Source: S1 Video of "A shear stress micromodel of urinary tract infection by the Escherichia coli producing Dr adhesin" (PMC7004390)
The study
The authors pass bacterial suspensions through a parallel plate flow chamber over human bladder T24 cells or collagen, and test how fluid shear stress affects bacterial adherence mediated by Dr fimbriae, surface polymers that bind the host receptor DAF.

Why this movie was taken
It films Dr+ E. coli (a laboratory strain lacking type 1 pili, carrying plasmids for Dr fimbriae and GFP) flowing over a confluent T24 layer at 25°C. Green is GFP in the bacteria; the T24 cells carry no label. Four panels show separate flow experiments, labelled by shear stress: 0.01 (top left), 0.14 (top right), 0.58 (bottom left) and 1.15 pN/µm² (bottom right). Widefield fluorescence, 10x objective; exposure was matched to flow speed so that floating bacteria blur and surface-bound ones appear as spots. Each experiment lasts 20 min, played 30 times faster; no clock is printed. Scale bars 50 µm.

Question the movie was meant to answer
How do the number and position of bacteria on the cell layer change over time at each shear stress?

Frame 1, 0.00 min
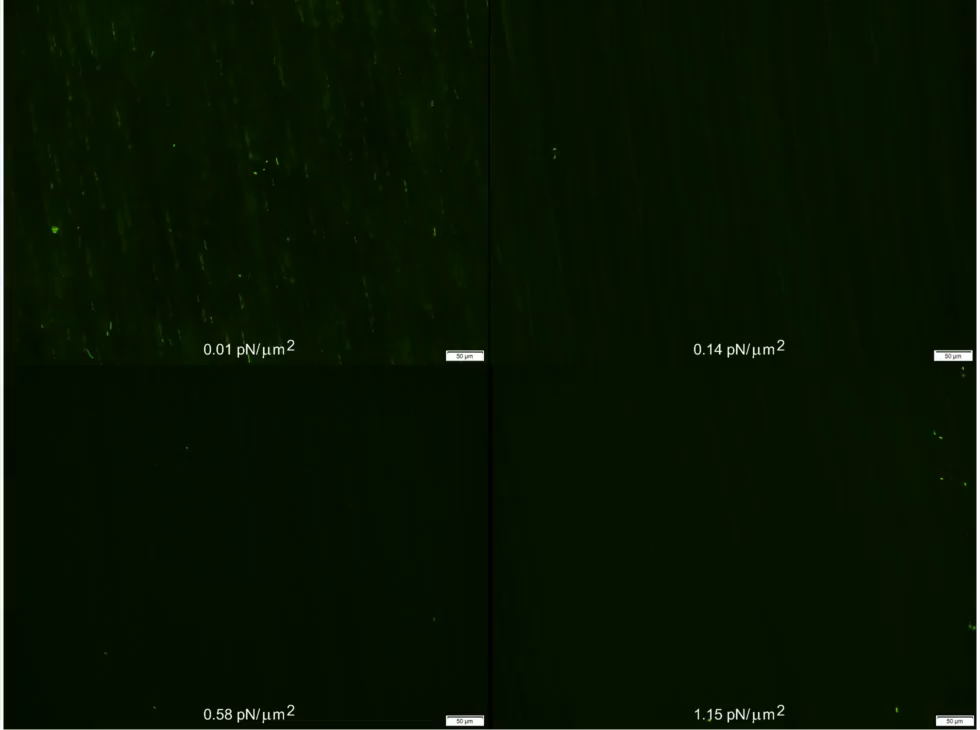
Dr+ *E. coli* are being carried over a confluent layer of T24 bladder cells, and their attachment has barely begun. Each bacterium displays Dr fimbriae, thin polymers of DraE subunits that, from other work, bind DAF (CD55), a lipid-anchored complement regulator on the epithelial surface. Because the strain lacks type 1 pili, mannose-specific FimH binding cannot account for capture. GFP shows only the bacteria; the T24 cells are present but unseen.

To stay, a bacterium must reach the surface, form fimbria–DAF bonds during a brief contact, and then withstand drag. Faster flow delivers more bacteria but shortens each contact and pulls harder on the bonds, so the four shear stresses test whether capture or bond strength limits colonisation, and whether bound cells stay put or creep downstream.

At 0.01 pN/µm², many bacteria are still drifting, drawn out as short streaks along the flow, with only a few compact spots that are probably attached cells. At 0.14, passing bacteria leave faint streaks and only a couple of spots stand out. At 0.58 a few isolated cells appear held, and at 1.15 a handful, mostly along one side of the field. Most of the epithelium is therefore unoccupied, and one frame cannot show how firmly these first cells are held.

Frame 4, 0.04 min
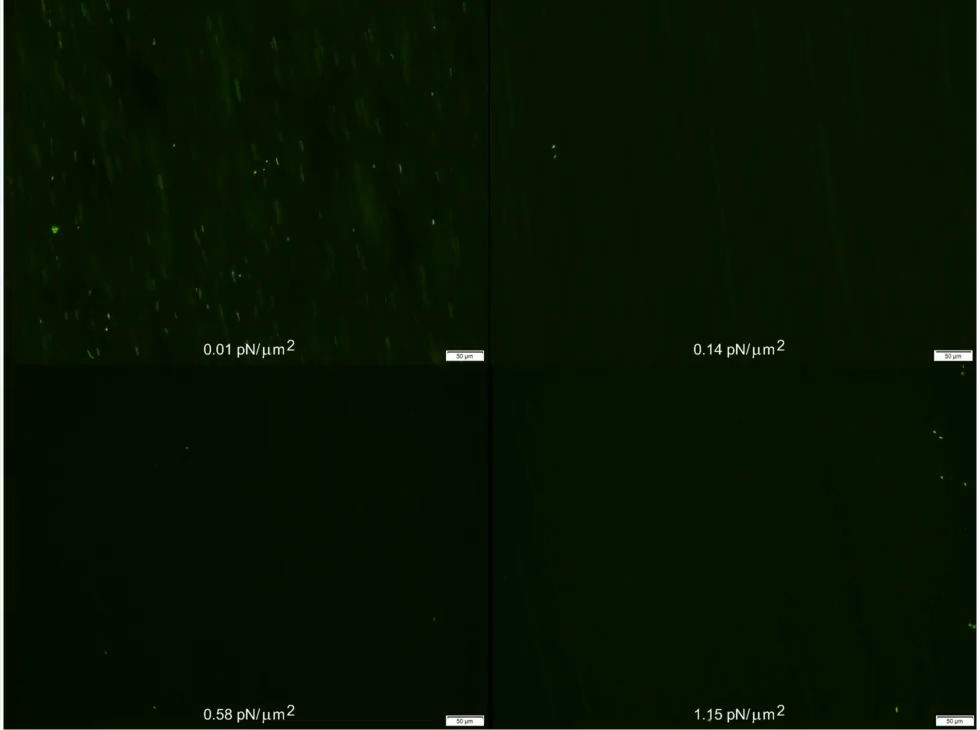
The bacteria at all four shear stresses have so far stayed bound where they were: the few attached cells hold position while, at the lowest stress, the suspended population around them turns over. At 0.01 pN/µm², the small central group, the clump near one edge, several lone cells and a curved, elongated bacterium all keep their places, whereas most of the short streaks are replaced by others. This strengthens the earlier reading that the compact spots are attached cells, probably held by several fimbria–DAF bonds each, though the frames do not show the bonds themselves.

The pair at 0.14 and the scattered cells at 0.58 and 1.15 are also still in place, with no clear detachment or downstream creep. A few new compact signals at 0.01 may be fresh contacts, but slow near-surface bacteria would look the same, so they need to persist before counting as captures. The interval is too short to compare capture rates.

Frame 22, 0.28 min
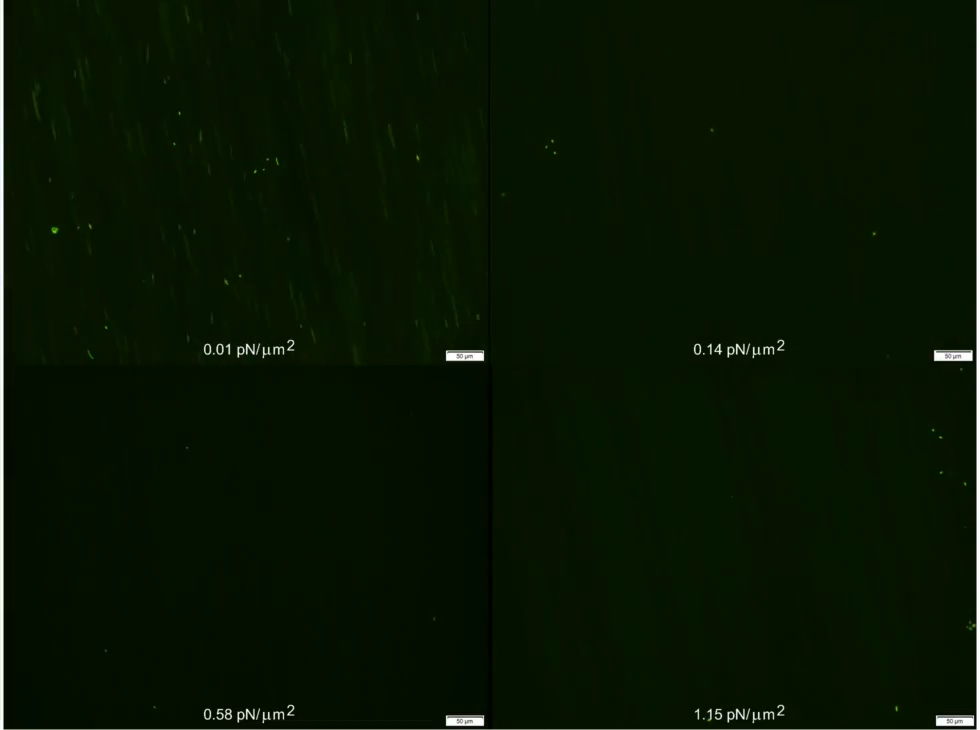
Dr+ bacteria have begun to accumulate at 0.14 pN/µm²: a third cell settles beside the original pair, and lone bacteria lodge at three other places, one after another. The newcomers land mostly apart, as expected if each is captured separately from the stream, probably by fimbria–DAF bonds.

At 0.01 pN/µm², the central group, the edge clump and the curved cell stay put, but at least three other compact bacteria travel steadily downstream, by roughly 70 to 120 µm at 5–8 µm/s, while the faster streaks pass at about 30 µm/s. In a watery medium at this stress, flow alone would carry an unbound cell within a micrometre of the surface at about this speed. These bacteria are therefore probably skimming the epithelium without lasting bonds, although brief tethering is possible. A compact outline does not by itself mark a bound cell here.

At 1.15, the edge cluster gains cells and one bacterium shifts a few micrometres along the flow axis; the few at 0.58 do not change.

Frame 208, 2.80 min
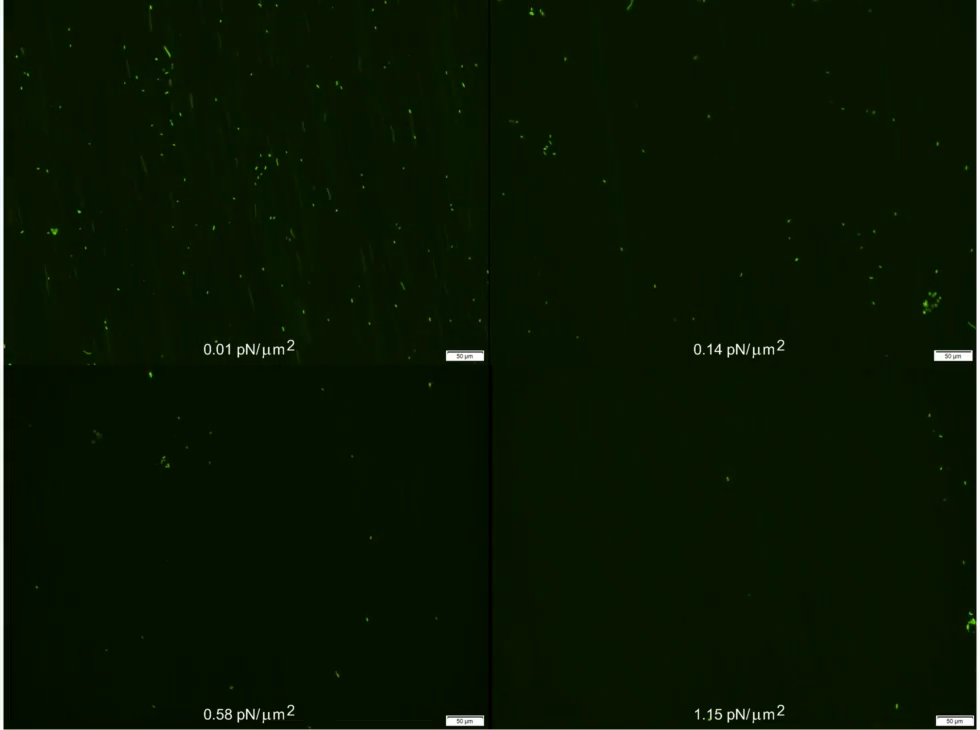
Dr+ bacteria are now accumulating fast at the lower stresses: about a hundred new cells settle at 0.01 pN/µm² and about fifty at 0.14, against a smaller, later gain of some twenty at 0.58 and only about six at 1.15. Although faster flow carries more bacteria past, fewer are retained, so brief contact or drag on young bonds probably limits capture; each field is a single sample.

Most new cells arrive singly, but at 0.14 a cluster about 25 µm across appears between 1.1 and 1.5 min and then fills in. That roughly matches one T24 cell, perhaps rich in DAF or raised, though an arriving clump could have seeded it. A filamentous bacterium lodges beside this patch by 1.3 min and stays. Division is far too slow at 25°C to explain these gains.

At 1.15, a few bacteria creep 20–25 µm downstream, at roughly 10 to 30 µm/min, while others beside them barely move. Such slow, steady travel argues against free drift and fits bonds that break and re-form.

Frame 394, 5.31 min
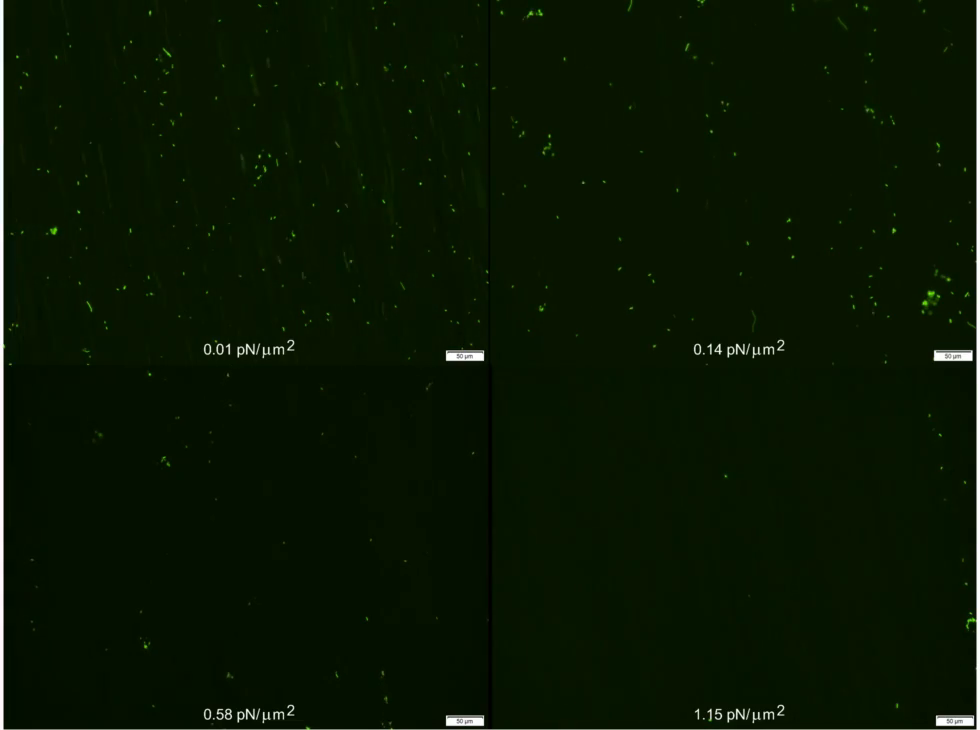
Dr+ bacteria are now gaining fastest at 0.14 pN/µm², where attached cells roughly double while 0.01 adds about fifty to its larger population. Retention does not simply fall as flow rises: a slow stream may supply too few bacteria to the surface, and a fast one allows too little bonding, which would favour an intermediate stress. Bonds strengthened by shear are a less likely cause, because other work reports that Dr-bearing bacteria hold host cells by slip bonds, which weaken under load (PMC13608002). Each field is one sample.

At 0.14, many newcomers settle beside earlier cells, about three times as often as random landing would give, forming pairs and short rows along the flow axis. Local DAF, slowed flow behind a bound cell, or short downstream creep could each explain this. The dense cluster tightens into a few brighter clumps by about 4 min, probably by packing, although defocus would merge cells too. A second filamentous bacterium lodges by 3.22 min and stays.

At 0.58, a small group forms after about 4 min. At 1.15 there is almost no gain, but the edge cluster rearranges into an arc roughly 20 µm across, as if its bacteria had been pushed around the rim of one raised T24 cell.

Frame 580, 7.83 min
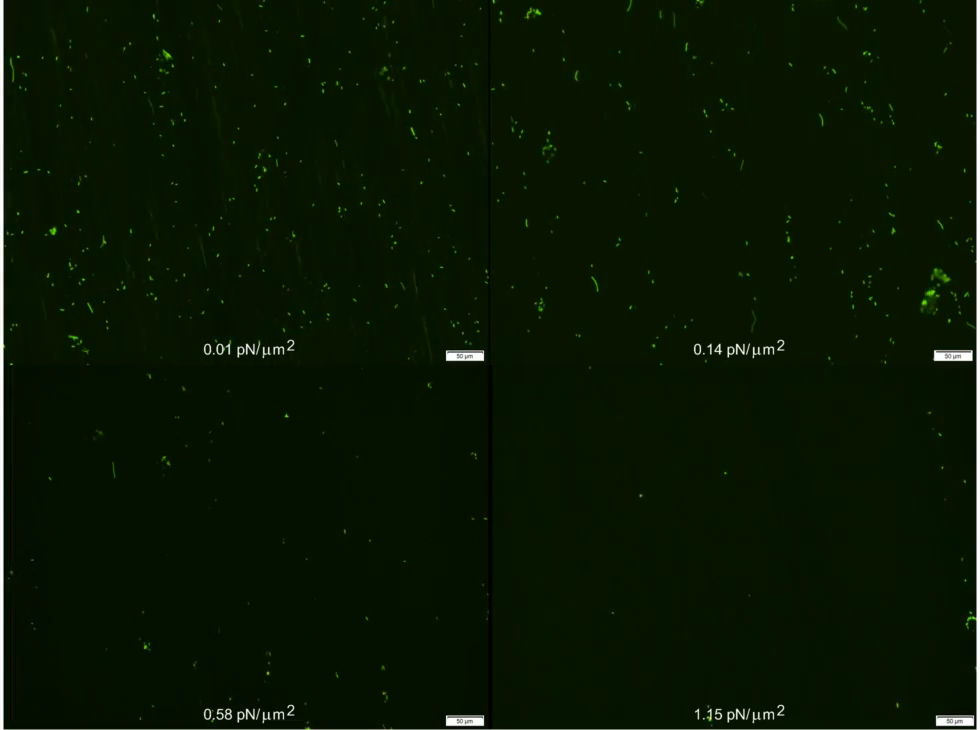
Dr+ bacteria keep accumulating at both lower stresses, with 0.01 pN/µm² again slightly ahead at about a hundred new cells against some ninety at 0.14, and more filamentous cells are being captured. At 0.14, several long bacteria lodge roughly along the flow axis, one by 5.73 min, and remain there; at 0.01 the longest, nearly 40 µm, also settles. They arrive already long, so they did not elongate in place, and their persistence argues against motion blur. Their length could offer more fimbriae for DAF binding, while drag would align a tethered filament with the stream.

Beside the dense cluster at 0.14, a second patch about 20 µm across fills in from a few scattered cells, mostly by 6.6 min. Repeated recruitment there suggests a local feature, perhaps a DAF-rich or raised T24 cell, or binding between bacteria. Part of the first cluster looks diffuse, as bacteria sitting above the focal plane on a raised cell would.

At 0.01, single cells and small groups settle, while the central group stays put. At 0.58, a few cells are added, including one elongated one; 1.15 stays sparse, with its edge arc still held.

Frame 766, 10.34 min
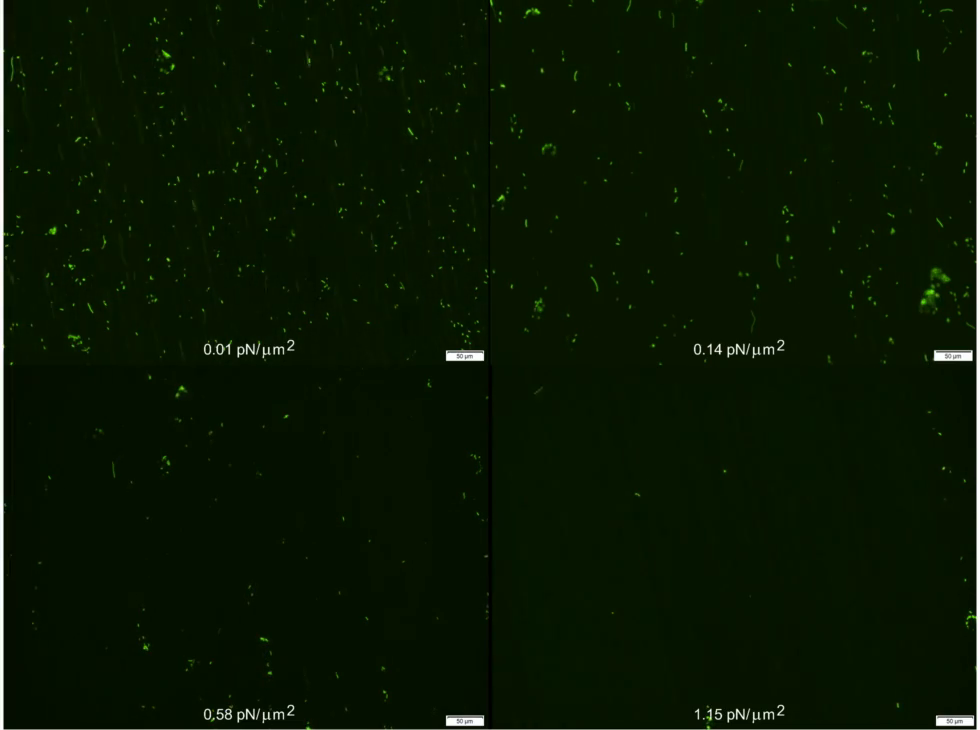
Dr+ bacteria still lodge at 0.01 pN/µm² at an undiminished pace, about a hundred in this interval, while capture at 0.14 falls to roughly forty, less than half its previous gain. With gentle drag and long contacts, retention at 0.01 may simply be limited by how fast cells reach the surface. The slowing at 0.14 could mean that favoured sites are filling or that supply has dropped; the frames do not say which.

Capture also happens in clumps. At 0.58, two bright, blurred bodies reach a lone bound cell from upstream after 9.3 min, become a ring 15–20 µm across at 9.5 min and close into a compact mass held by 9.9 min, too fast for division. A loose aggregate probably snagged there; a loosened T24 cell studded with bacteria would look similar.

Binding is not always lasting. At 0.14, an older ring of bacteria loses members by about 8.6 min, leaving an arc on its downstream side. A bacterium just beyond it, bound since the first minute, then creeps more than 50 µm downstream by 10.1 min, at nearly 30 µm/min. Elsewhere in that field, a small group forms by 8.7 min and another filamentous bacterium lodges. At 1.15, bacteria remain sparse and the edge arc holds.

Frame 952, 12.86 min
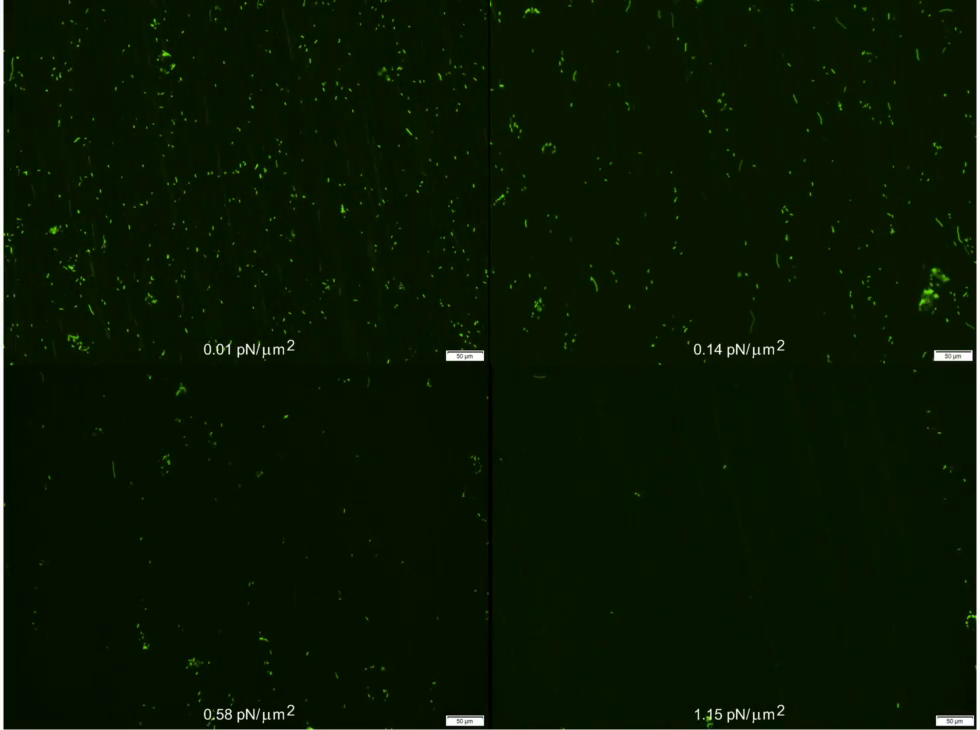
Dr+ bacteria continue to colonise the two lower-stress layers, with 0.01 pN/µm² adding about a hundred cells and 0.14 about forty. At 0.01, single cells still arrive across the layer, a compact group fills in by about 11.2 min, and a bright pair or small clump appears by 11.6 min and then holds. Passing streaks persist, so the stream is still supplying bacteria.

At 0.14, newcomers land beside earlier cells more often than chance would give, and long filamentous bacteria are again captured: at least two lodge upstream or downstream of the dense cluster along the flow axis, and another lies farther away. The cluster now resolves into distinct bright bacteria, but much of that sharpening is probably focus, so it is weak evidence for growth or packing.

At 0.58, about thirty cells are added; the snagged mass stays bound and small groups beside it and elsewhere grow, probably from local DAF, sheltered flow or bacterial contact. At 1.15, the edge arc holds, while an elongated bacterium pivots and slips 15–20 µm downstream between 10.3 and 10.7 min, then stays fixed across the flow. It probably swung on a few bonds until others caught, and its crosswise rest shows that drag alone does not set its orientation.

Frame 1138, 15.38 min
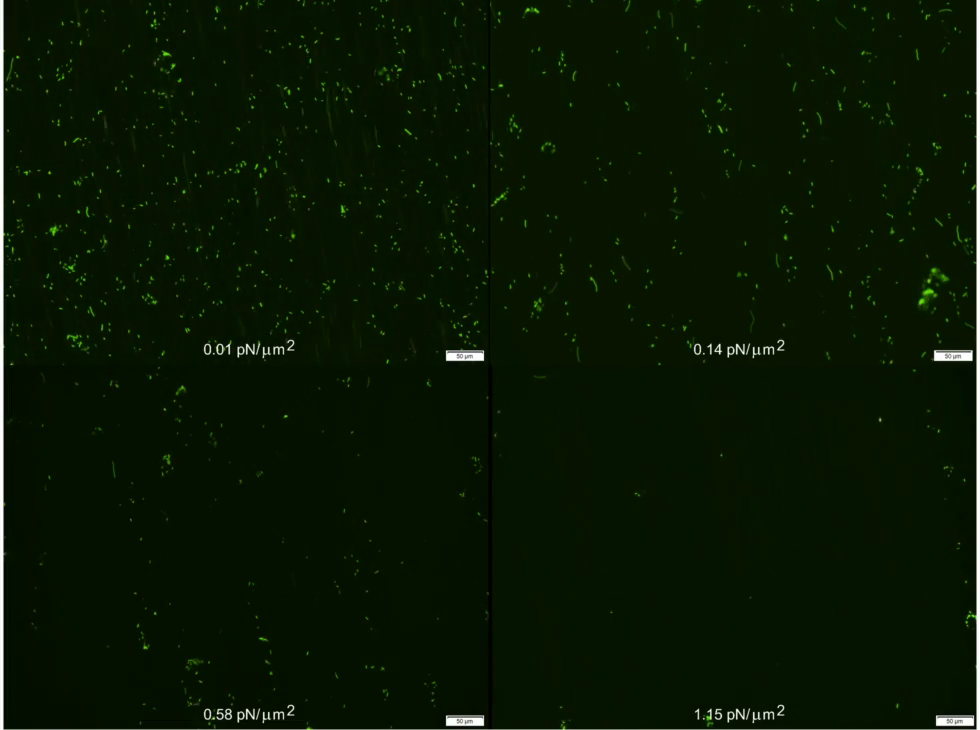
Dr+ bacteria are still colonising the epithelium, again most at 0.01 pN/µm², where about ninety cells are added, roughly twice the gain at 0.14. At 0.14, a new row of several bacteria forms roughly along the flow axis near the dense cluster from 13.5 min and fills in between 14.3 and 14.7 min. Its members appear one after another, so repeated capture beside bound cells fits, though a small aggregate stringing out is possible; division is too slow.

A filamentous bacterium that lodges at 13.5 min then shows how such a cell can turn on its hold. It creeps downstream, lies across the flow at 14.3 min and by 14.5 min trails the other way, its centre having moved about 30 µm. It probably swung around bonds near its downstream end until drag pulled it straight behind them.

At 0.01, most bound cells keep their places. At 0.58, loose groups appear in previously sparse areas, so capture there is slow but not saturated.

At 1.15, the edge arc holds, and a lone mid-field bacterium bound since the first half-minute creeps about 15 µm downstream without letting go. Some cells appear only briefly, yet the net gain of about seven is the largest at this stress since the start.

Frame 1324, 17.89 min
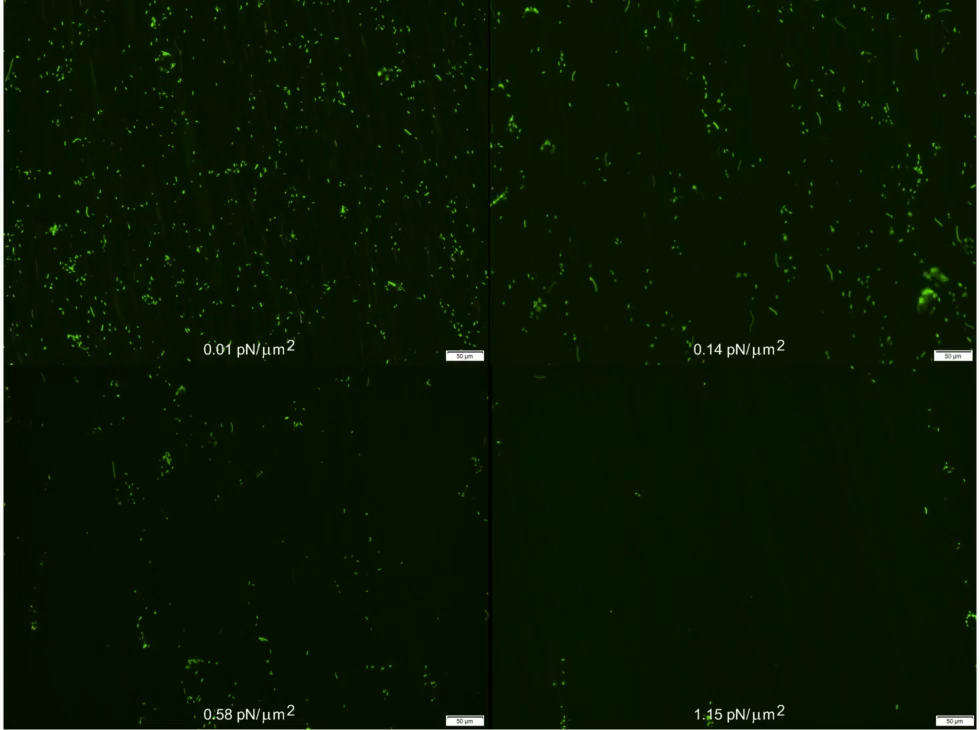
Dr+ bacteria are still being captured at all four stresses, but the strongest flow now shows how a growing clump can fail. At 1.15 pN/µm², the lone bacterium that had been creeping downstream since early in the run is joined by a second by 16.1 min; they merge and swell within about half a minute into a bright clump some 10 µm across, which is swept away at 16.6 min and leaves a single bacterium behind. A larger body catches more drag, so it probably outgrew the few bonds anchoring it.

In the same field, a short row along the flow axis appears just downstream of an older bound patch by 16.6 min. Its members slide up to about 20 µm downstream and then hold, so creep out of the patch probably helps to build it. The edge arc also holds, but several lone bacteria appear only briefly.

At 0.58, some fifteen bacteria populate a patch about 35–40 µm wide, the size of a T24 cell, mostly by 17.2 min. From 17.4 min several cells surround a previously lone bacterium elsewhere, far too fast for division.

At 0.14, the recent row gains neighbours and its members rearrange. At 0.01, nearly eighty cells are added and a bright elongated bacterium or clump lodges by 17.05 min, so surface sites are not yet exhausted.

